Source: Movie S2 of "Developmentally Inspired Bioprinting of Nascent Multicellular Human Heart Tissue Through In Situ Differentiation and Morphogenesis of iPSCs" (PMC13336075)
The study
The authors print dense suspensions of undifferentiated human induced pluripotent stem cells (iPSCs) in Matrigel into a soft agarose granular support bath. They then treat the printed constructs with CHIR99021 (WNT activation) followed by IWP-4 (WNT inhibition), a protocol intended to direct the cells towards mesoderm and cardiac lineages inside the construct.

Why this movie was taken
It is part of the functional testing of the treated constructs. The live construct was loaded with the calcium dye Cal 520 (green, brighter when intracellular calcium rises) and filmed at 37°C on a confocal microscope, 10X magnification, without pacing. Single green channel, one panel. The methods give a recording rate of 10 frames per second; the playback rate of this file is not stated. The matching figure is from day 14 of differentiation, so this is probably day 14 too. No clock or scale bar is visible in the two frames supplied. The paper also cites Movie S2 for brightfield drug-response videos, but these frames are fluorescence.

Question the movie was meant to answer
Does the calcium signal in the construct change over time, and if so, where and with what pattern?

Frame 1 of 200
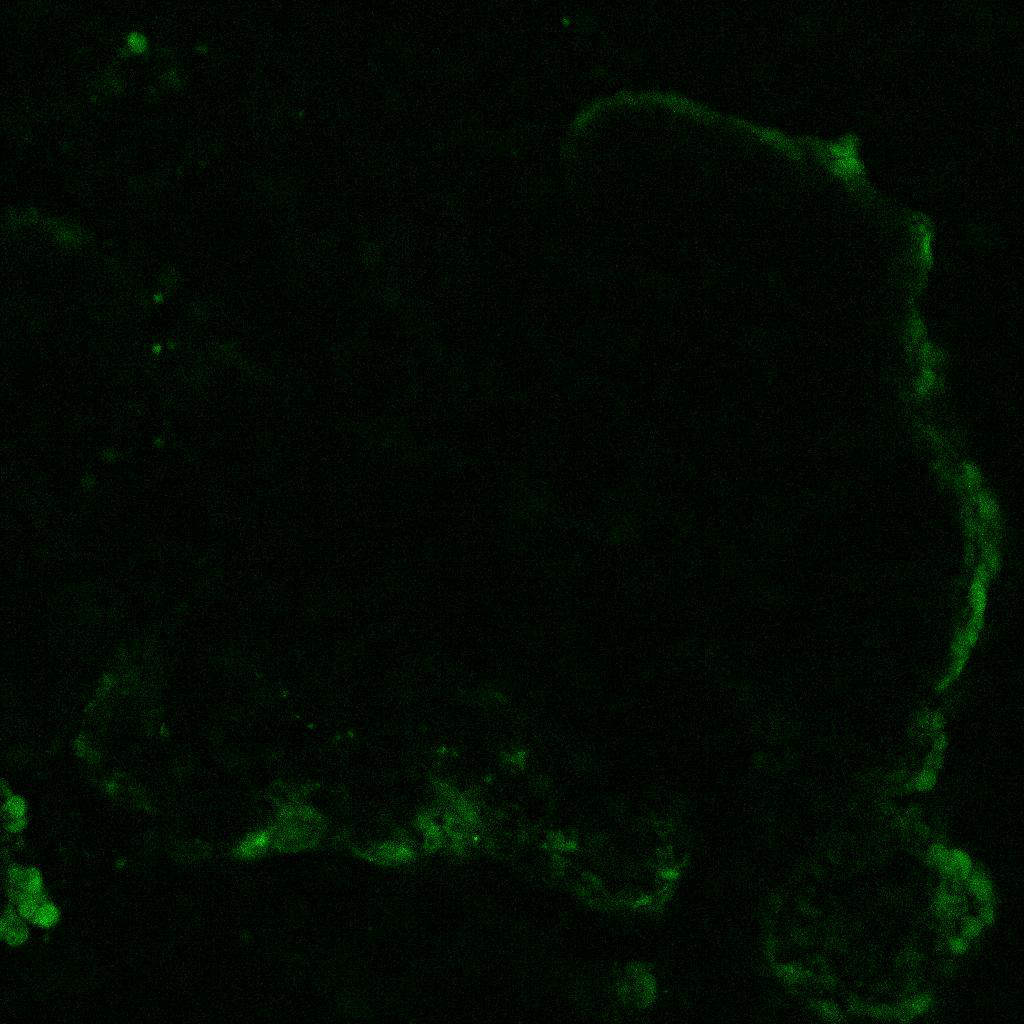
The construct is living tissue grown from printed iPSCs that were pushed through WNT activation and then inhibition, a sequence that in other work yields mesoderm and then cardiomyocytes. In such cardiomyocytes, an action potential opens L-type calcium channels, the entering calcium triggers ryanodine receptors to release more from the sarcoplasmic reticulum, and SERCA and the sodium-calcium exchanger then clear it. Gap junctions pass the excitation on, so coupled cells rise nearly together. With no pacing, any repeated Cal 520 rise here would have to start within the tissue, and its spread would show which cells are coupled.

At this moment the cells form a thin, curving wall, one to a few cells thick, that borders a large dark region and joins a rounded, cell-lined structure at its lower end. Patchier cell groups lie along the lower border, and a separate cluster of round cells sits at the edge of the field. The dark region is probably a cavity or gel, though poorly loaded or out-of-plane cells would look the same. Cal 520 is moderate along the wall and brighter in the compact clusters, but dye loading and cell thickness also set brightness, so one frame cannot separate resting from activated calcium, or identify cardiomyocytes.

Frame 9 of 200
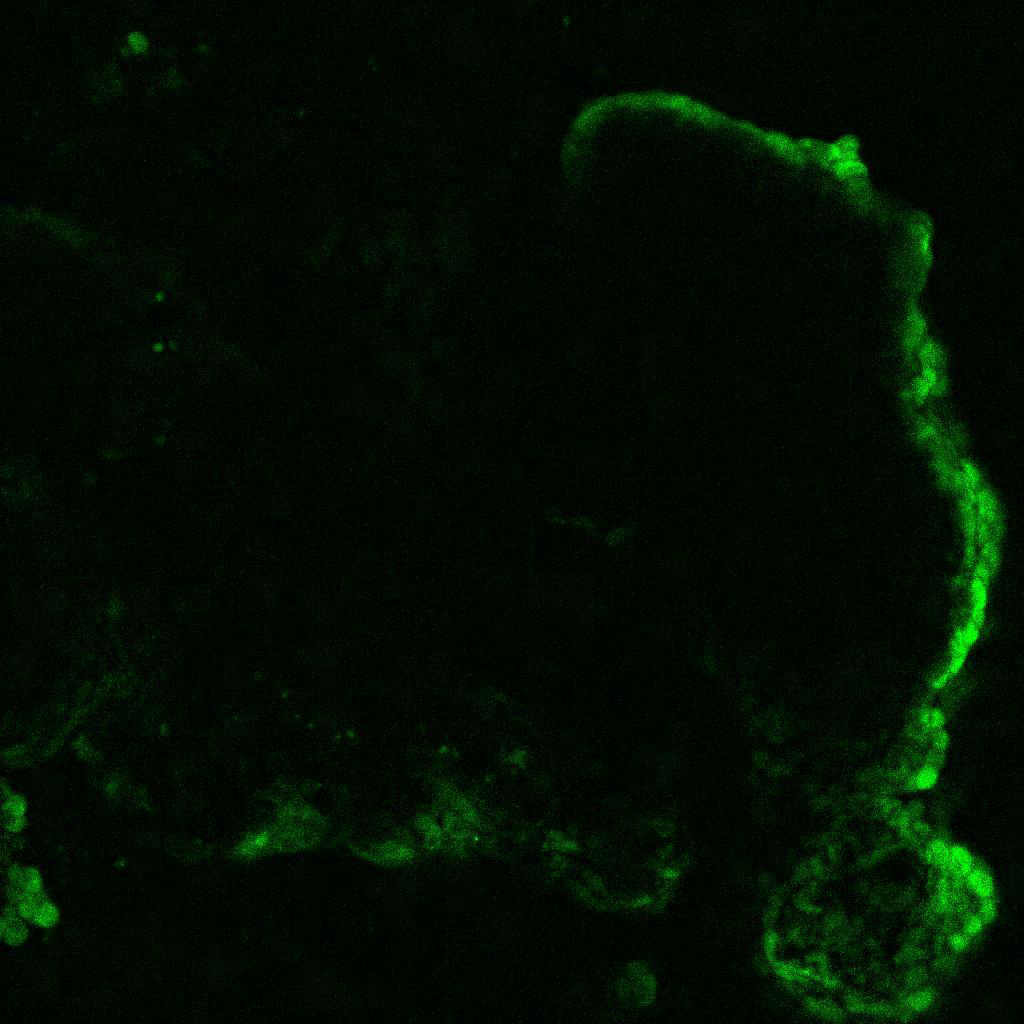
The wall and the rounded structure at its lower end fire a calcium transient together, starting unpaced within the tissue. Cal 520 drifts slightly down until frame 6, jumps along the whole wall by frame 7, stays high at frame 8 and has lost about a third of its rise by frame 9. If movie frames match the 10 per second recording, the rise takes about 0.1 s and recovery is slower. That fits excitation-triggered calcium release followed by SERCA and exchanger clearance, probably in gap-junction-coupled cardiomyocytes, though kinetics alone do not prove identity. The tissue also contracts: by frame 8 the lower wall and rounded structure are pulled along the wall by about a third of a cell's width, the wall's far tip shifts towards them, and most of this reverses by frame 9.

A strand and patches inside the dark region and a cell band on the opposite side brighten with the wall, so that region is not entirely empty cavity or gel. The patchy lower-border groups and separate round cells barely change; they may be non-cardiac, uncoupled or damaged. At frame 6, before the wall, a spindle-shaped cell in the dark region and a small round profile above the cup-shaped end of the lower border brighten on their own, so not every active cell follows the wall.

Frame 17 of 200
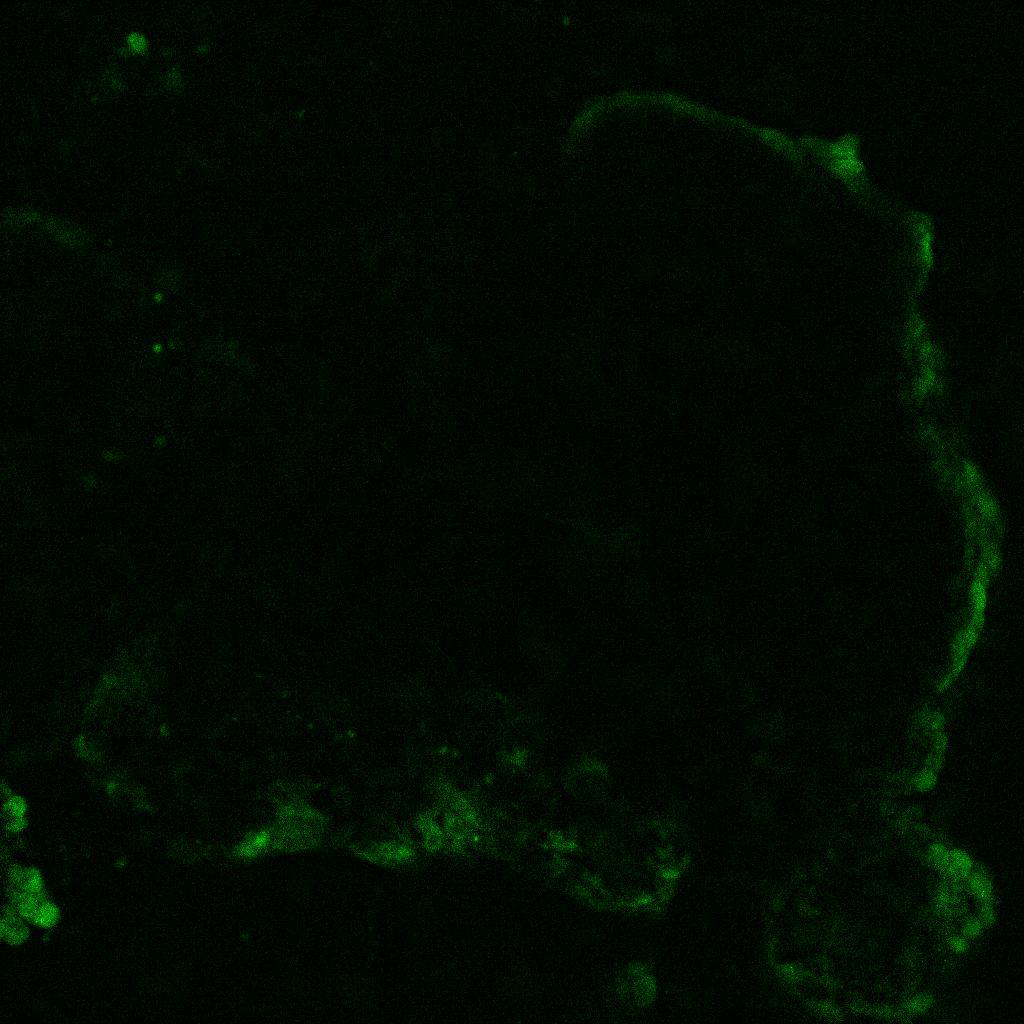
The wall and rounded structure are now in the recovery phase of the transient: calcium falls in both together, quickly until about frame 13 and more slowly to frame 17, with no second rise. If movie frames match the 10 per second recording, this decay has lasted about 0.9 s, far longer than the upstroke. That asymmetry fits brief release followed by pumping, probably SERCA refilling the sarcoplasmic reticulum and the exchanger extruding the rest. Dye buffering may also prolong the decay.

The lower wall and rounded structure have slid back to their resting position by about frame 10, while Cal 520 is still at nearly half of its rise. The twitch is therefore much shorter than the calcium signal, perhaps because force falls once calcium drops below what the filaments need.

The lower-border groups and separate round cells hold steady, which argues against bleaching or a general focus change as the cause. The inner strand, the lining of the rounded structure and the opposite-side band fade in place almost to background, as active cells clearing calcium would. The round profile above the cup-shaped end brightens again at frame 17, 11 frames after its first flash and while the wall is near rest, so it is probably a separate, spontaneously active cell or tiny cluster.

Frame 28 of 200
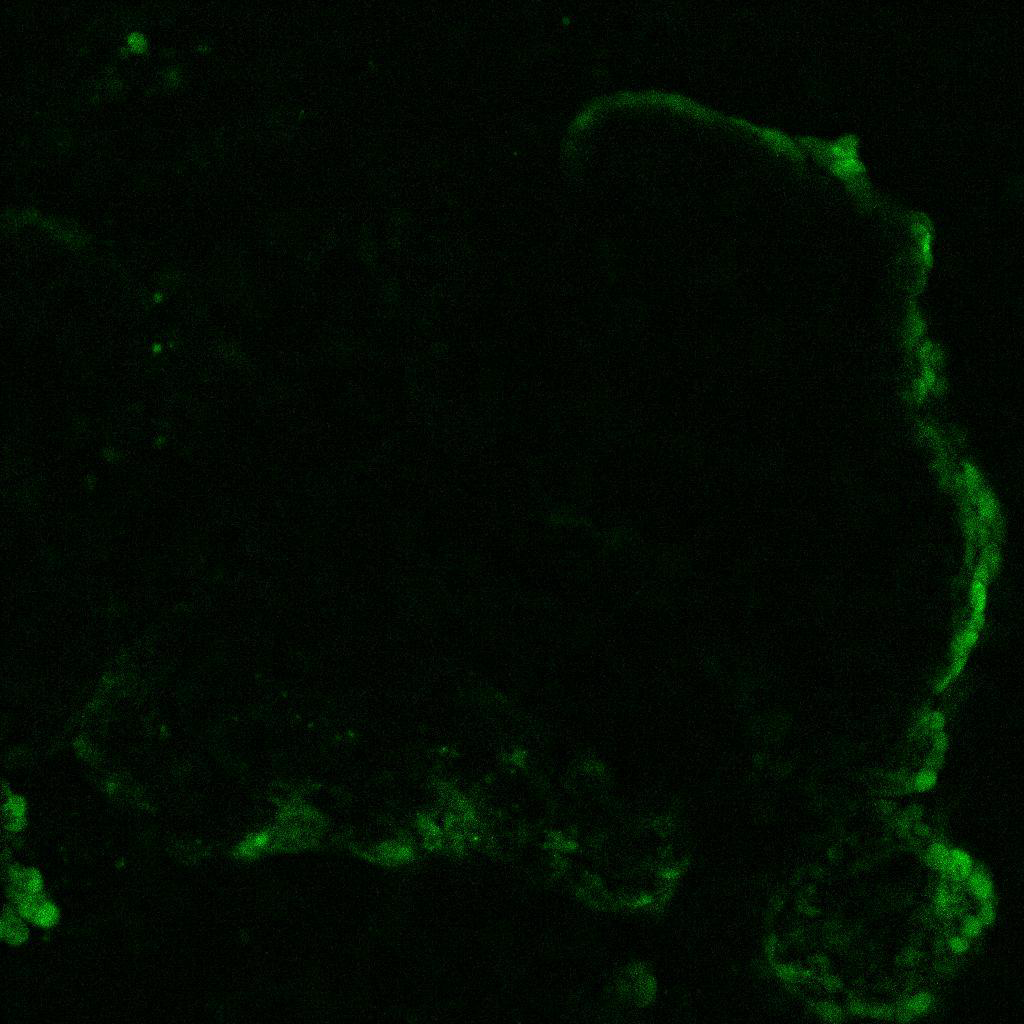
The wall and rounded structure fire a second unpaced transient, so the tissue activates repeatedly. Cal 520 falls slowly to its lowest level at about frame 21, is partly raised at frame 22 and at its peak at 23, then declines to frame 28, still above the pre-beat level. The upstrokes are about 15 to 16 frames apart, roughly 1.6 s or 38 per minute if movie frames match the recording rate. Two beats cannot establish regularity. Probably a pacemaker-like group depolarises spontaneously and gap junctions carry the excitation.

The partial rise separates events slightly. At frame 22 the wall is at about a quarter of its rise, deeper patches and the inner strand are further on at about half, and the opposite-side band has hardly begun. This hints that excitation starts in the interior and reaches that band last, though movement through focus could alter such faint signals. The lower wall has not moved at frame 22, but it is pulled along at 23 and 24, so calcium release precedes contraction.

The lower-border groups and round cells stay steady. The round profile above the cup-shaped end flashes alone at about frame 28, again 11 frames after its last, keeping its own faster rhythm.

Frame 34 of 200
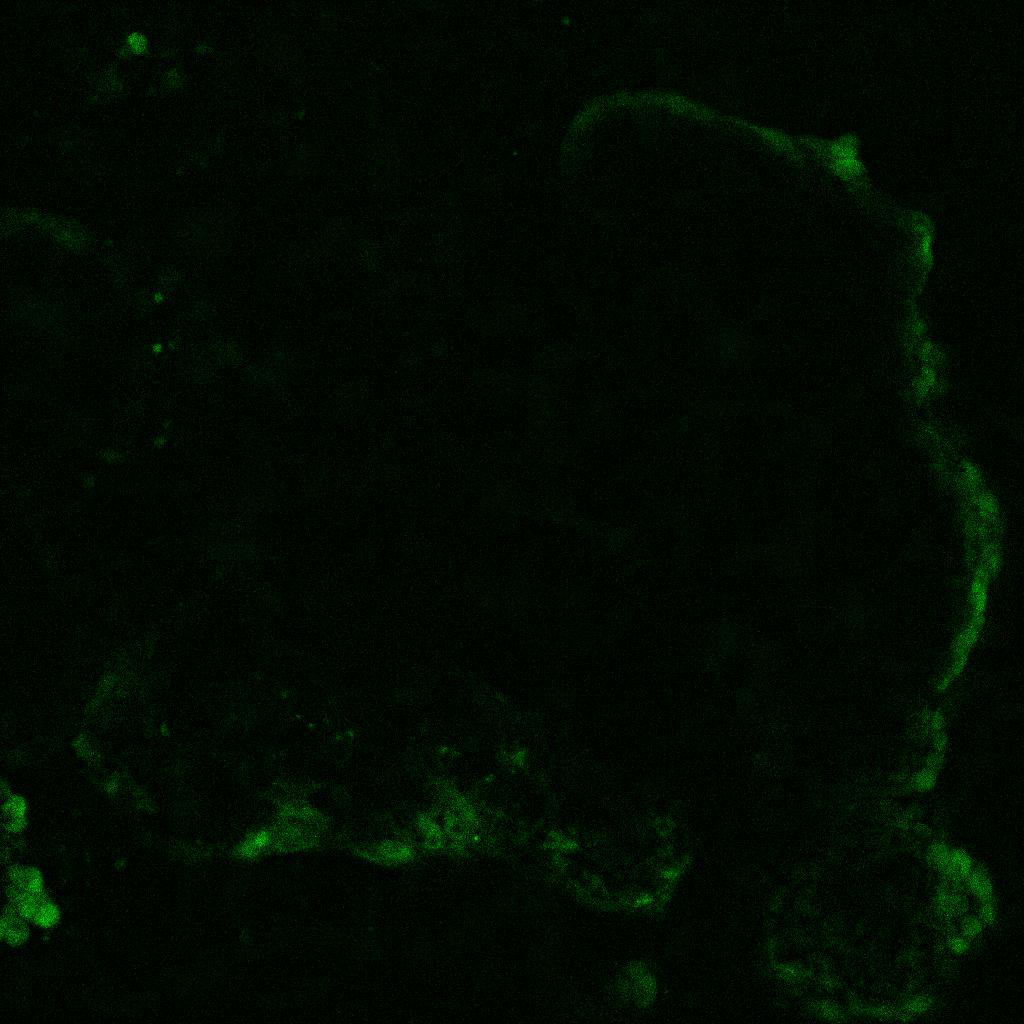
The wall and rounded structure are still recovering from their second transient: calcium falls in both together, gradually from frame 28 to 34, with no third rise. If movie frames match the 10 per second recording, recovery has now lasted about 1.1 s since the strong signal at frame 23, repeating the slow decay of the first beat. The shared decline suggests that cells along this tissue clear calcium at similar rates, probably through SERCA and the sodium-calcium exchanger. Cells are probably repolarised by now, but the dye does not report voltage.

The wall lies in its resting position throughout, so mechanical relaxation ended well before calcium clearance did. The inner strand, the band at the wall's base and the opposite-side band are all back near background, so they follow the active tissue's cycle. The lower-border groups and round cells remain steady. The round profile above the cup-shaped end fades over frames 28 to 31, a small transient of its own that begins late in the wall's recovery and so was not triggered by the wall's upstroke.

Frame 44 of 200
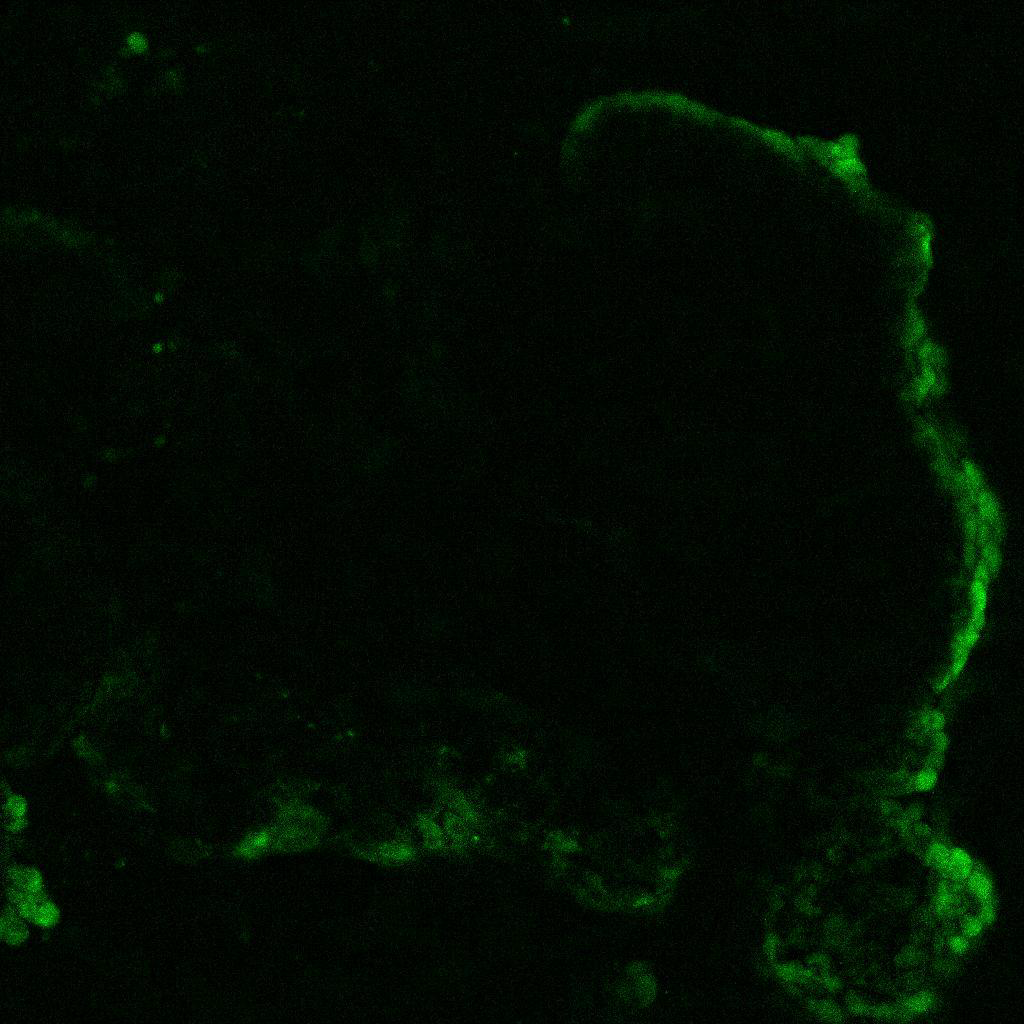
The wall and rounded structure fire a third unpaced transient. Calcium sinks to its lowest point by frame 38, shows a slight foot in the lower wall at 39, is strongly raised throughout both by 40 and peaks at 41, then falls quickly to frame 44, repeating the fast-release, slower-clearance cycle. This upstroke comes about 17 to 18 frames after the second, against about 16 before. The rhythm is therefore sustained but not strictly regular, as in many spontaneous pacemakers. The lower wall and rounded structure again pull along the wall, most at frame 41, and return by about 43.

The inner strand, the cell band reaching from the wall's base and patches deeper in the dark region flash with the beat, so active tissue probably extends above or below the focal plane. The spindle-shaped cell there lights up alone at frames 38 and 39, before the wall, as it did before the first beat; it may be an early site or a cell with its own rhythm. The opposite-side band is active tissue too: it brightens with the beat and decays with a calcium-like tail, while the dimmer patch beside it stays in view. The round cells and cup-shaped end stay steady. The round profile above the cup fires at about frames 39 and 40, close to this beat by coincidence of its own 11-frame rhythm.

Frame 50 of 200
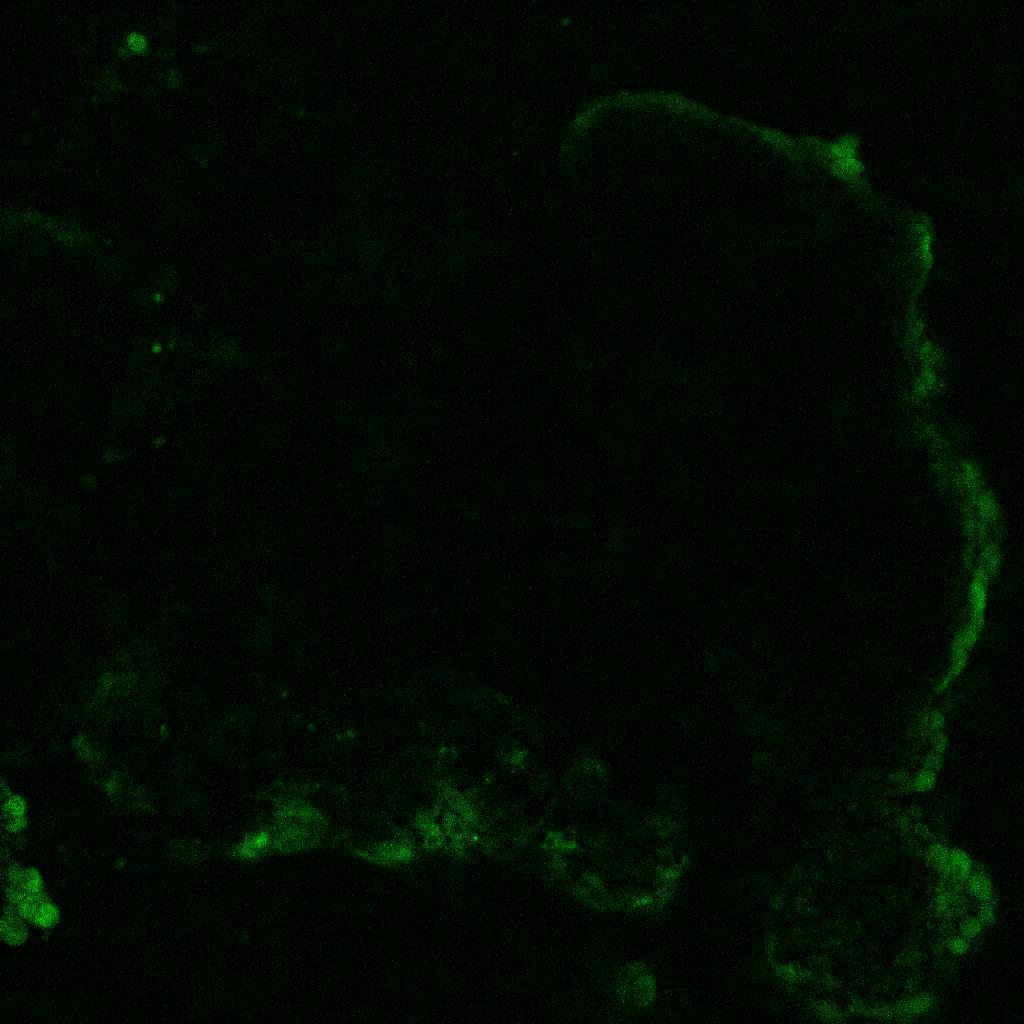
The wall and rounded structure are clearing calcium from their third transient, and no new release interrupts the fall. Cal 520 drops in both together from frame 44 to 50, with the steeper part over by about frame 47. If movie frames match the 10 per second recording, recovery has lasted about 0.9 s since the strong signal at frame 41, much like the first two beats. This similarity suggests that removal, probably by SERCA and the sodium-calcium exchanger, keeps pace with each release. The lining of the rounded structure, the cell band at the wall's base and the opposite-side band sink towards background again, and the wall stays in its resting position.

The round profile above the cup-shaped end brightens again at frame 50, its fifth flash at intervals of about 11 frames, while the wall is nearly at rest. The cup itself hardly changes and no tissue is moving at this moment, so this is better read as the profile's own calcium transient, in a cell or tiny cluster not coupled to the wall, than as tissue settling into focus.

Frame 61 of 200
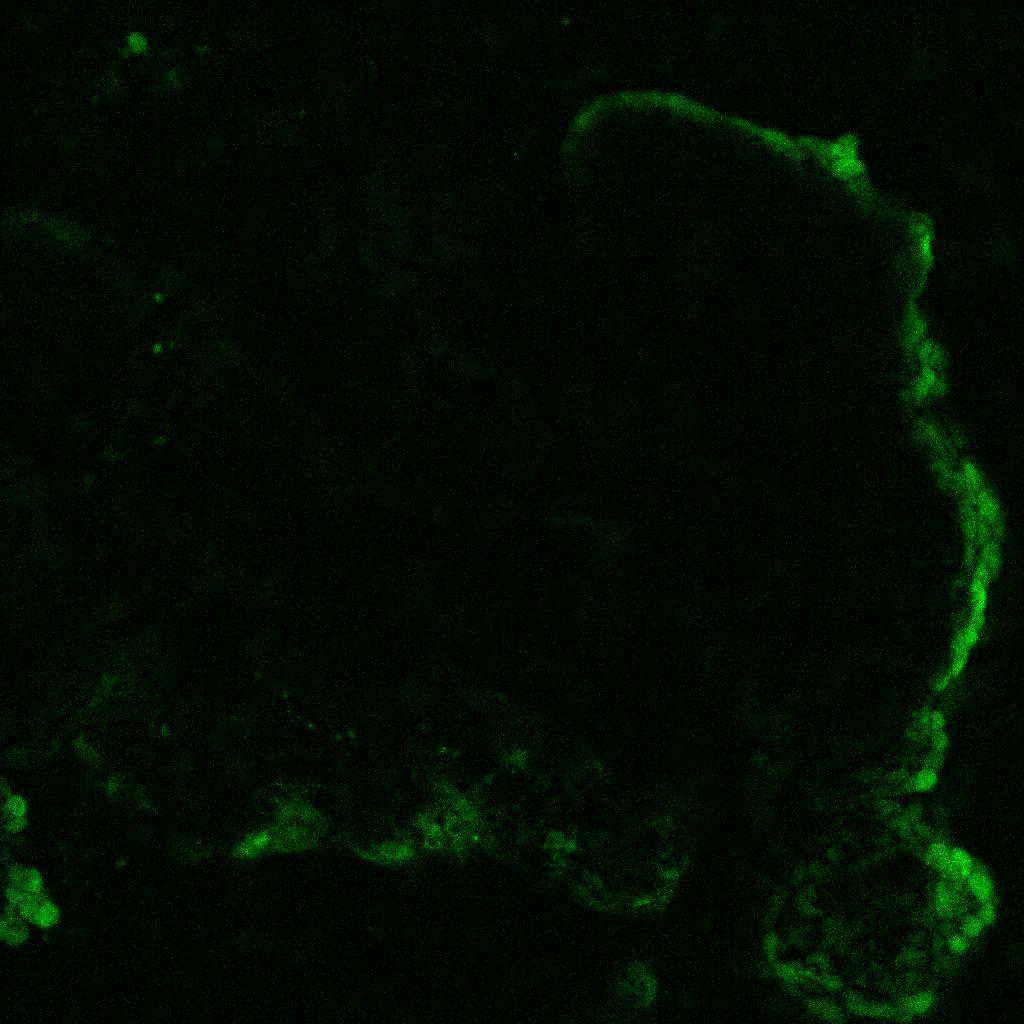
The wall and rounded structure fire a fourth unpaced transient, caught partway up at its first frame. Cal 520 sinks to its minimum by frame 55, is at about two fifths of its rise at 57, peaks at 58 and is falling by 59 and 61. If movie frames match the recording rate, the rise again takes no more than about 0.2 s. Upstrokes have now come about 16, 17 and 17 frames apart, a sustained, roughly regular rhythm near 36 per minute.

At frame 57 the lower wall has not moved although calcium is already up; at 58 it is pulled along by about a quarter of a cell's width and it is back by about 60, so release precedes contraction within one frame. The deeper patches and inner strand are further along their rise at frame 57 than the wall, while the opposite-side band has barely started, the same order as in the second beat.

The spindle-shaped cell lights up alone over frames 52 to 54, several frames before the wall, so it does not simply trigger the beat. The round profile above the cup flashes at about frame 60 on its own cycle. The lower-border groups and round cells still do not join in.

